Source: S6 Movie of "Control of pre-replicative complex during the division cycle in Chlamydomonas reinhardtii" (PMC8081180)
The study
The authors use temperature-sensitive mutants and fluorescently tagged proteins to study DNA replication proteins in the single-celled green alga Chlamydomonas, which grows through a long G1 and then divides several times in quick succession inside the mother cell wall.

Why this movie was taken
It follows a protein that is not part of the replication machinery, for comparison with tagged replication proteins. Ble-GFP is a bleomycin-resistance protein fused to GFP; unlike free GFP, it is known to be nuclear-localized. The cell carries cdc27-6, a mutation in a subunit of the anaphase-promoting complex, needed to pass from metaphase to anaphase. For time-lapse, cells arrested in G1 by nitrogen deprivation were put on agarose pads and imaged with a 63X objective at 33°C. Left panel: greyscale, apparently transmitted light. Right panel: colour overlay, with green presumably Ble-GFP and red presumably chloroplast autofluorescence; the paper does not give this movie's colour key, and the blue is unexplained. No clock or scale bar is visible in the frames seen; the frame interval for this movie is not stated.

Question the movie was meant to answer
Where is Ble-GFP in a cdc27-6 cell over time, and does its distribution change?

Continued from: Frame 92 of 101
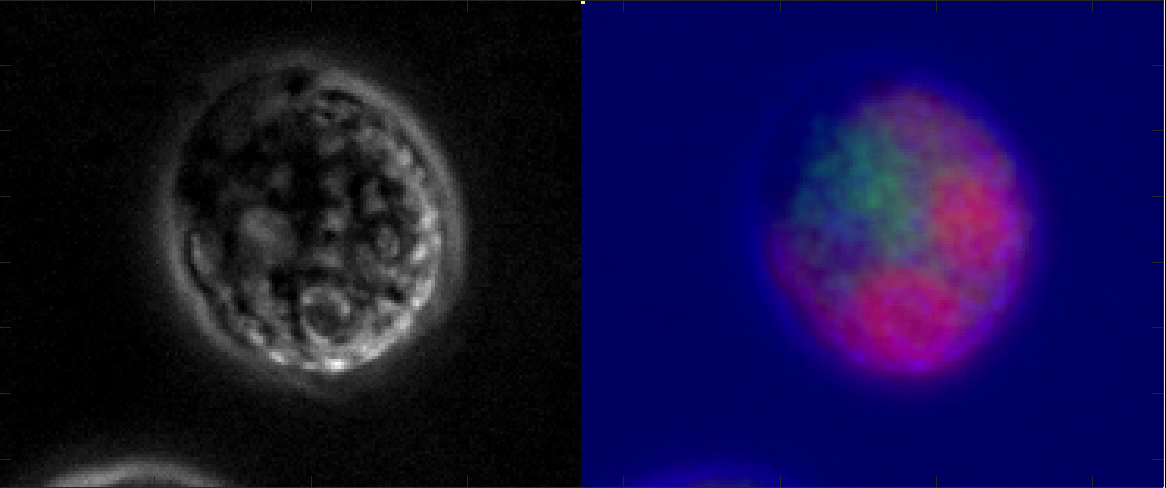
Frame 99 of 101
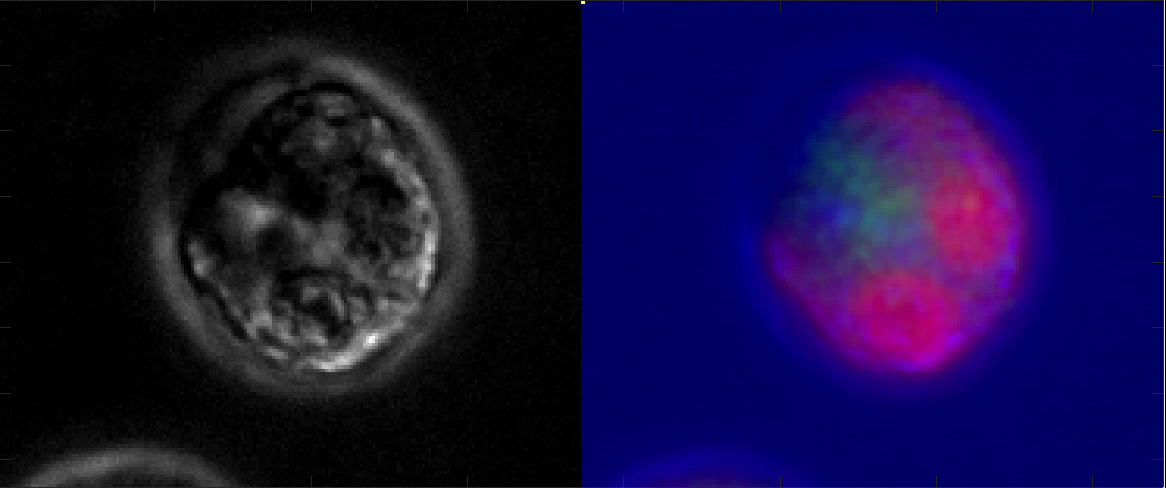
The protoplast is drawing back from parts of its wall, so the mild swelling I suggested at frame 92 did not last. From about frame 94 it withdraws beside the cup's mouth, leaving a wide space there by frame 99, and a narrower gap opens along the basal side. The fluorescent cell body keeps nearly the same overall area, so this is local withdrawal and reshaping under the wall, perhaps with the wall itself standing farther out, rather than clear shrinkage of the whole cell. Disturbed volume control in a stressed, arrested cell could explain it. An abortive furrow is less likely, because the retraction is broad and no completed cleft crosses the cell.

The large pale body rounds up and brightens by frame 94, then becomes smaller and irregular, while dark spaces open beside it, clearest at frame 98. This reversal suggests vacuoles being remodelled or passing through focus, rather than steady swelling.

Ble-GFP stays weak where that body lies and, by the end, forms a dimmer, mottled patch nearer the cell centre. Its total signal is now falling as well as its peak, so bleaching, loss of the protein or declining health is adding to the earlier release. It neither recovers its compact shape nor separates into two, so anaphase is still not evident. The chloroplast is undivided, though the pyrenoid's sheath looks more broken, perhaps from tilt.

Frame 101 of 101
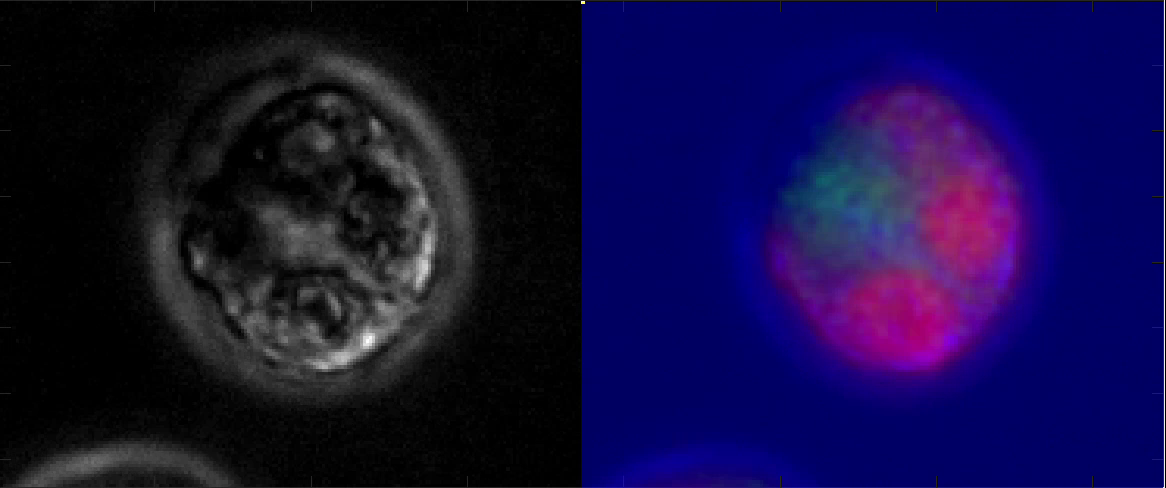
The cell ends the movie undivided, with Ble-GFP in one broad, loose patch on the flank beside the chloroplast. As the large pale body fades into a diffuse band, Ble-GFP spreads back slightly across that flank by frame 101. This suggests the body had been displacing Ble-GFP-containing nucleoplasm or cytoplasm, though refocusing could produce the same exchange. The protein neither regains its compact nuclear form nor forms two bodies, so the cell gives no sign of anaphase or of daughter nuclei re-forming.

The pale band now runs inward between the chloroplast's side and basal lobes, where the chloroplast signal is at its thinnest relative to the lobes, with a dark line over the pyrenoid. This could be a partial, abortive furrow or chloroplast constriction, but cytoplasm between folded lobes is equally plausible, and furrows were not seen in cdc27-6 cells in other work [PMC9448001]. The wide space beside the cup's mouth persists.

Overall, Ble-GFP went from tightly nuclear to loosely confined at frame 55 and never returned, whereas the dividing companion cell regains compact nuclei within one or two frames of each dispersal. Mitotic release held open by a pre-anaphase block is the best explanation; bleaching, loss of protein and late stress can account for the slow fading that follows.

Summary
*Chlamydomonas* grows through a long G1, then divides inside the mother wall. The anaphase-promoting complex is needed to leave metaphase, so cdc27-6 at 33°C should stall mitosis before anaphase. In other work, cdc27-6 cells keep a stable spindle for hours, against about four minutes in wild type, and form no cleavage furrow [PMC9448001]. Times are frame numbers because this movie's interval is not stated.

From frame 1 to 54, the nucleus held Ble-GFP in one compact body in the mouth of the chloroplast cup while the cell grew by roughly a quarter in area and the nuclear signal broadened. Around frames 53–54 the protoplast shifted, and at frame 55 Ble-GFP abruptly became dimmer and soft-edged, as a nucleolus-like ring disappeared. It firmed briefly at 56–57 and 64–66 but never recovered. Until about frame 82 the patch broadened while the cell's total Ble-GFP signal stayed nearly steady; after that the total also fell.

From about frame 71 the protoplast retracted beside the cup's mouth, and the chloroplast signal thinned progressively between two lobes, while a dent on the basal flank came and went. Pale bodies, perhaps vacuoles, appeared from about frame 87. At frame 101 the cell had one pyrenoid, one Ble-GFP patch and no completed division.

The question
The movie answers this well for one cell. Ble-GFP's distribution changes: it is tightly nuclear until frame 54, suddenly less bounded at frame 55, and broad and dim to the end. The companion Ble-GFP cell, which divides normally, gives the key comparison. Its Ble-GFP also disperses just before the first furrow, for one frame, and again for two frames before the second division, then returns to compact daughter nuclei. In cdc27-6 the same dispersal lasts the remaining 46 frames. If frames are about three minutes apart, as the clock in the cdc27-6 MCM4-Venus movie suggests, that is over two hours. So a protein with no part in replication also leaves the nucleus in mitosis, and loss of nuclear signal in an APC-blocked cell need not be specific to replication proteins.

The nuclear envelope, DNA and spindle are not marked, and the nuclear signal was close to saturated before the change, so how much escaped cannot be given. The cell also moved just beforehand, but a focal shift does not explain a change that lasts. Bleaching, loss of protein or late stress probably add to the slow fading.

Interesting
1. The chloroplast thins steadily between two lobes from about frame 75, while Ble-GFP forms one patch and only one pyrenoid is visible. In the dividing companion cell the chloroplast is cut within a few frames of Ble-GFP dispersal. Chloroplast constriction may start without anaphase, more slowly. Confidence is low to moderate, since folding could look similar. Z-stacks with plastid-division (FtsZ) and furrow-microtubule markers would test this.

2. The protoplast shifts and its nucleus moves toward one flank at frames 53–54, just before Ble-GFP loosens. Pre-division rotation may be coupled to mitotic entry. The movement is fairly clear, but the companion cell shows no comparable shift, so the link is a guess. Tracking many cells with basal-body and spindle markers would test the timing.

3. The protoplast leaves a lasting space beside the cup's mouth, and pale bodies appear late. The cdc27-6 cell carrying MCM4-Venus shows both, along with a reversible dent in its chloroplast side, so these may be recurring features of prolonged arrest. Confidence is moderate for the pattern, low for the cause. Vacuole and lipid dyes, osmotic changes, and unblocked cells imaged equally long would help separate arrest from light or heat stress.

